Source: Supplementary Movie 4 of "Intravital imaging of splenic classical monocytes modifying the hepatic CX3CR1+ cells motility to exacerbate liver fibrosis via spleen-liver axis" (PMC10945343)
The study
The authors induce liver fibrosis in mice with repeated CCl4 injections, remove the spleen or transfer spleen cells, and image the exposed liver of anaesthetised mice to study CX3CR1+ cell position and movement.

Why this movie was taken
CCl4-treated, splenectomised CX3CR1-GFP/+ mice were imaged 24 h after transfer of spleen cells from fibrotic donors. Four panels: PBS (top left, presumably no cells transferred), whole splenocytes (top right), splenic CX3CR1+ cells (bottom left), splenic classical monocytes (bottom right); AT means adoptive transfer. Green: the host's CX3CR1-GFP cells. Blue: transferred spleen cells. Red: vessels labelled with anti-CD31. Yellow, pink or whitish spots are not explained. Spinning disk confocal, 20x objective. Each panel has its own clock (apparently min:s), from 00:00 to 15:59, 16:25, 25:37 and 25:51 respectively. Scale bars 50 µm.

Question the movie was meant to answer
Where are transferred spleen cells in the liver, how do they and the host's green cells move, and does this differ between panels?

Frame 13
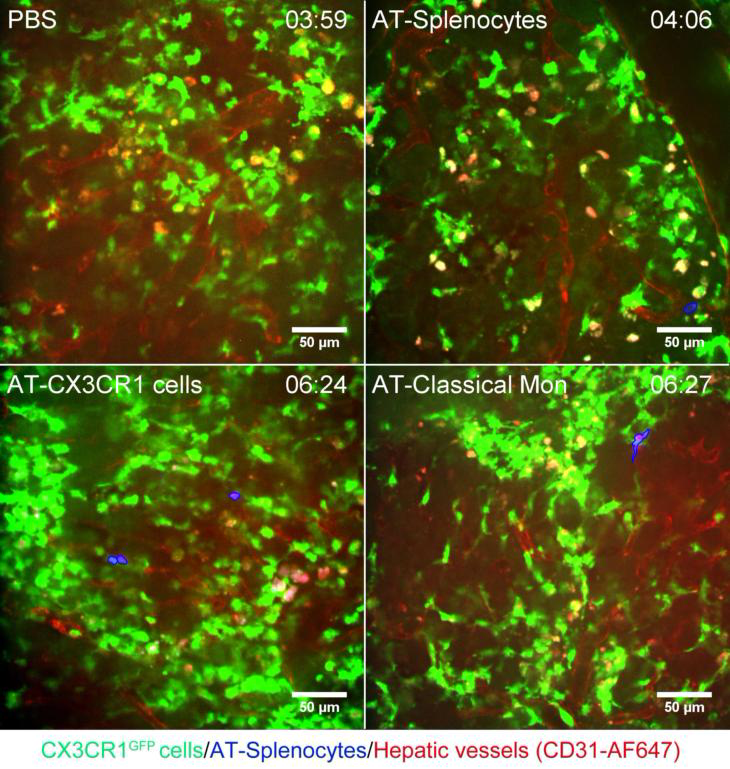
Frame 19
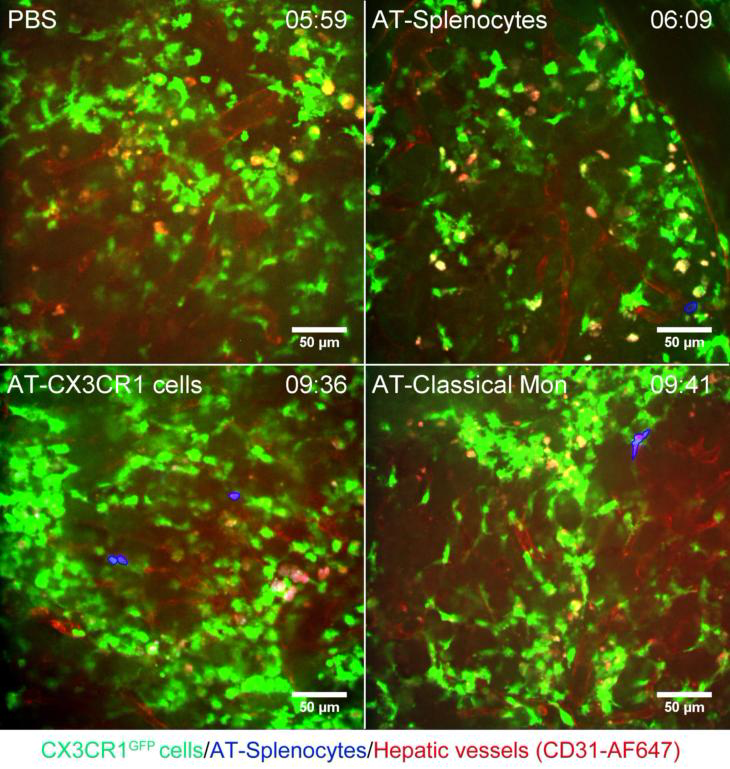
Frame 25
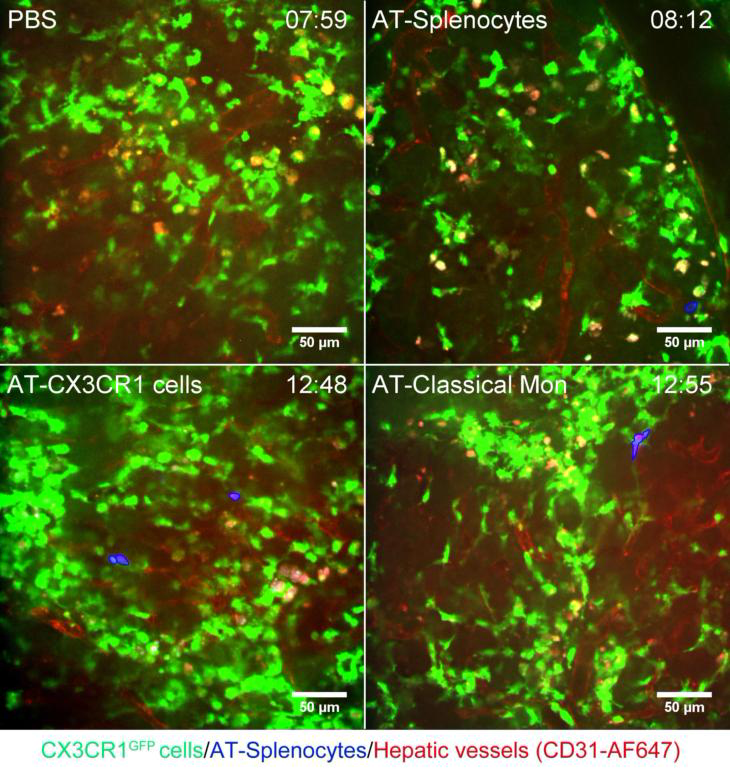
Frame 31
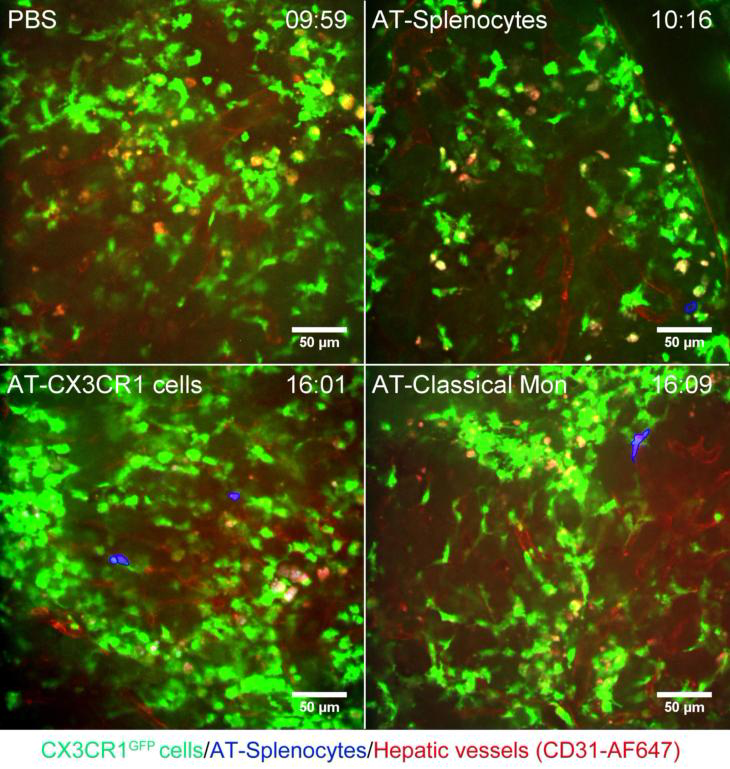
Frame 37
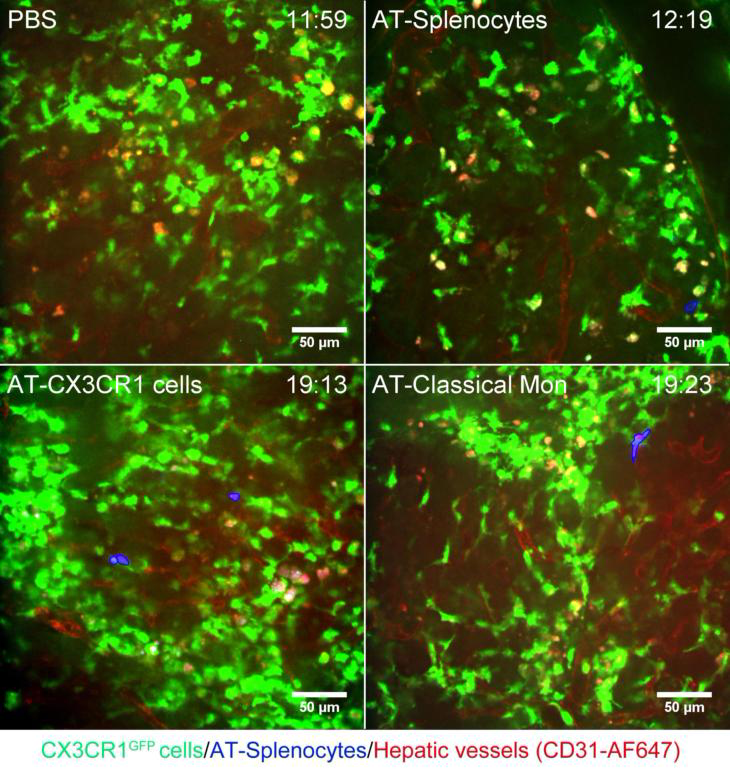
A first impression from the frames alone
One vessel segment is used by host CX3CR1 cells in turn, from both ends, with most journeys toward the host cluster. Frames: at least four host cells crawl along this segment at about 10-16 µm per minute. Two approach from opposite ends, one stops and turns back, and later journeys go toward the cluster. Established knowledge: opposed travel in one segment does not fit drift in one-way blood flow, and the speed matches patrolling monocytes in other vascular beds. Inference: the segment may be a preferred route that feeds or drains the cluster, because most neighbouring host cells stay still. Repeated use of one track in fibrotic liver goes beyond general patrolling.

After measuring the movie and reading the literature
Host immune cells share a short vessel segment
In one scarred mouse liver, four of the host's own immune cells crawled in turn and in both directions through a short stretch of small vessel, which fits the known patrolling of blood monocytes, and one of the four seemed to squeeze in from the side.

Two limits come first. The movie is a single plane with no plasma dye, subset label or flow record, so nothing here tests cause, flow or wall crossing. And the segment was picked because it was busy.

Monocytes can crawl along the inner wall of small vessels instead of floating past. Is one short vessel beside a dense group of host CX3CR1 cells a special route for them?

The traffic is real: 4 cells in one segment. The panel moves by at most 0.25 px, and the kymograph shows continuous tracks (frames). One cell leaves the cluster side at 10.9 µm/min. A second comes from the far end at 16.6 µm/min, pauses and turns back. A third enters from beside the vessel and goes to the cluster. A fourth comes from the far end, pauses, and reaches the cluster edge. Two of the four fade from view, so their exits are unknown.

The wider reading is weak. Three legs run toward the cluster and two away. Only 0.56% of panel pixels have four or more passes, but the large vessel at lower right is at least as busy. Opposed tracks also occur on another segment and in the classical-monocyte panel. In one of four other movies (S5) a segment carries at least three legs one way and two the other.

Ordinary patrolling explains this. CX3CR1-GFP Ly6C-low monocytes in mouse liver crawl independently of flow at 2-21 µm/min (PMC4072804); reversals and travel with or against flow are reviewed in PMC5742122. The source measures these cells as a population (figures 5K-N, S15B, S16). Its mean for this group is about 4.3 µm/min, so these four are fast examples, partly because my leg speeds leave out pauses. I found no segment reuse described in the text passages or figures opened.

One detail deserves a better look. From frame 24 to 34 the third cell becomes a dumbbell: outside signal falls from 7818 to 37 while inside signal rises from 4336 to 13094. The two are anticorrelated (r = -0.95), the sum varies by 7%, and none of 622 control placements does the same. One cell moving inward fits well. Whether it crossed a wall is untested, and a faint CD31 band where it waited suggests a neighbouring vessel and a narrow junction. This is one event.

Verdict: observation confirmed; patrolling supported; a special feeding route not shown. A z-stack time-lapse with plasma dye would settle both open points.

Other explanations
1. Preferred route that feeds or drains the cluster (about 7%). For: 4-5 passes locally, while 0.56% of panel pixels have 4 or more. Against: the large vessel at lower right and a site near (275,250) score as high or higher; S5 has a like segment; 3 legs in, 2 out; the segment was picked because it was busy. The needed test, traffic per vessel length on all comparable segments over hours, cannot be run: CD31 is too faint here to outline all vessels.
2. Different cells coming into focus in turn, or drift (under 5%). Against: continuous tracks, drift at most 0.25 px. For: cells 1 and 2 fade, so their end points and separate identity after frame 15 are less certain.
3. Passive drift in flow (under 3%). Against: opposed travel at frames 10-14 and reversal at frame 22.
4. Crawling outside the vessel or between vessel and tissue (about 15%, can overlap with rival 1). Not excluded in one plane.
5. Transferred donor cells without visible blue (under 5%). Against: no blue on these cells; the source finds transferred CX3CR1 cells nearly still, 0.21 µm/min (figures S13B, S16B).

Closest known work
PMC4072804 (passages opened), the nearest: CX3CR1-GFP cells imaged in living mouse liver sinusoids; Ly6C-low cells crawl independently of flow, 2-21 µm/min, mean 7; faster near mature schistosome granulomas. Same: reporter, organ, speed, two directions. Differs: not CCl4 fibrosis with splenectomy and transfer; no reuse of one segment and no side entry in the passages read. Left as new: one worked example of serial two-way use of a segment in this setting, and one possible side entry.
PMC5742122 (review, passages opened): patrolling with or against flow, hairpins, 9-17 µm/min in microvessels of other organs.
PMC10945343 (source, opened): population motility of these cells.
Abstract only: PMC8485030 (crawling as search), PMC8437435 (preferred neutrophil exit sites), PMC7753044 (neutrophils returning to blood in brain).

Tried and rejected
Drift and splicing: at most 0.25 px, no jumps. Uniqueness of the segment: not upheld. Bias toward the cluster: 3 legs against 2. Parenchymal origin of cell 3: weakened by the faint CD31 band beside the vessel. Searches for repeated use of one path found no direct match, weak evidence of absence. Episode counting also fires on shimmering cell edges and the clock, so it ranks sites only roughly.

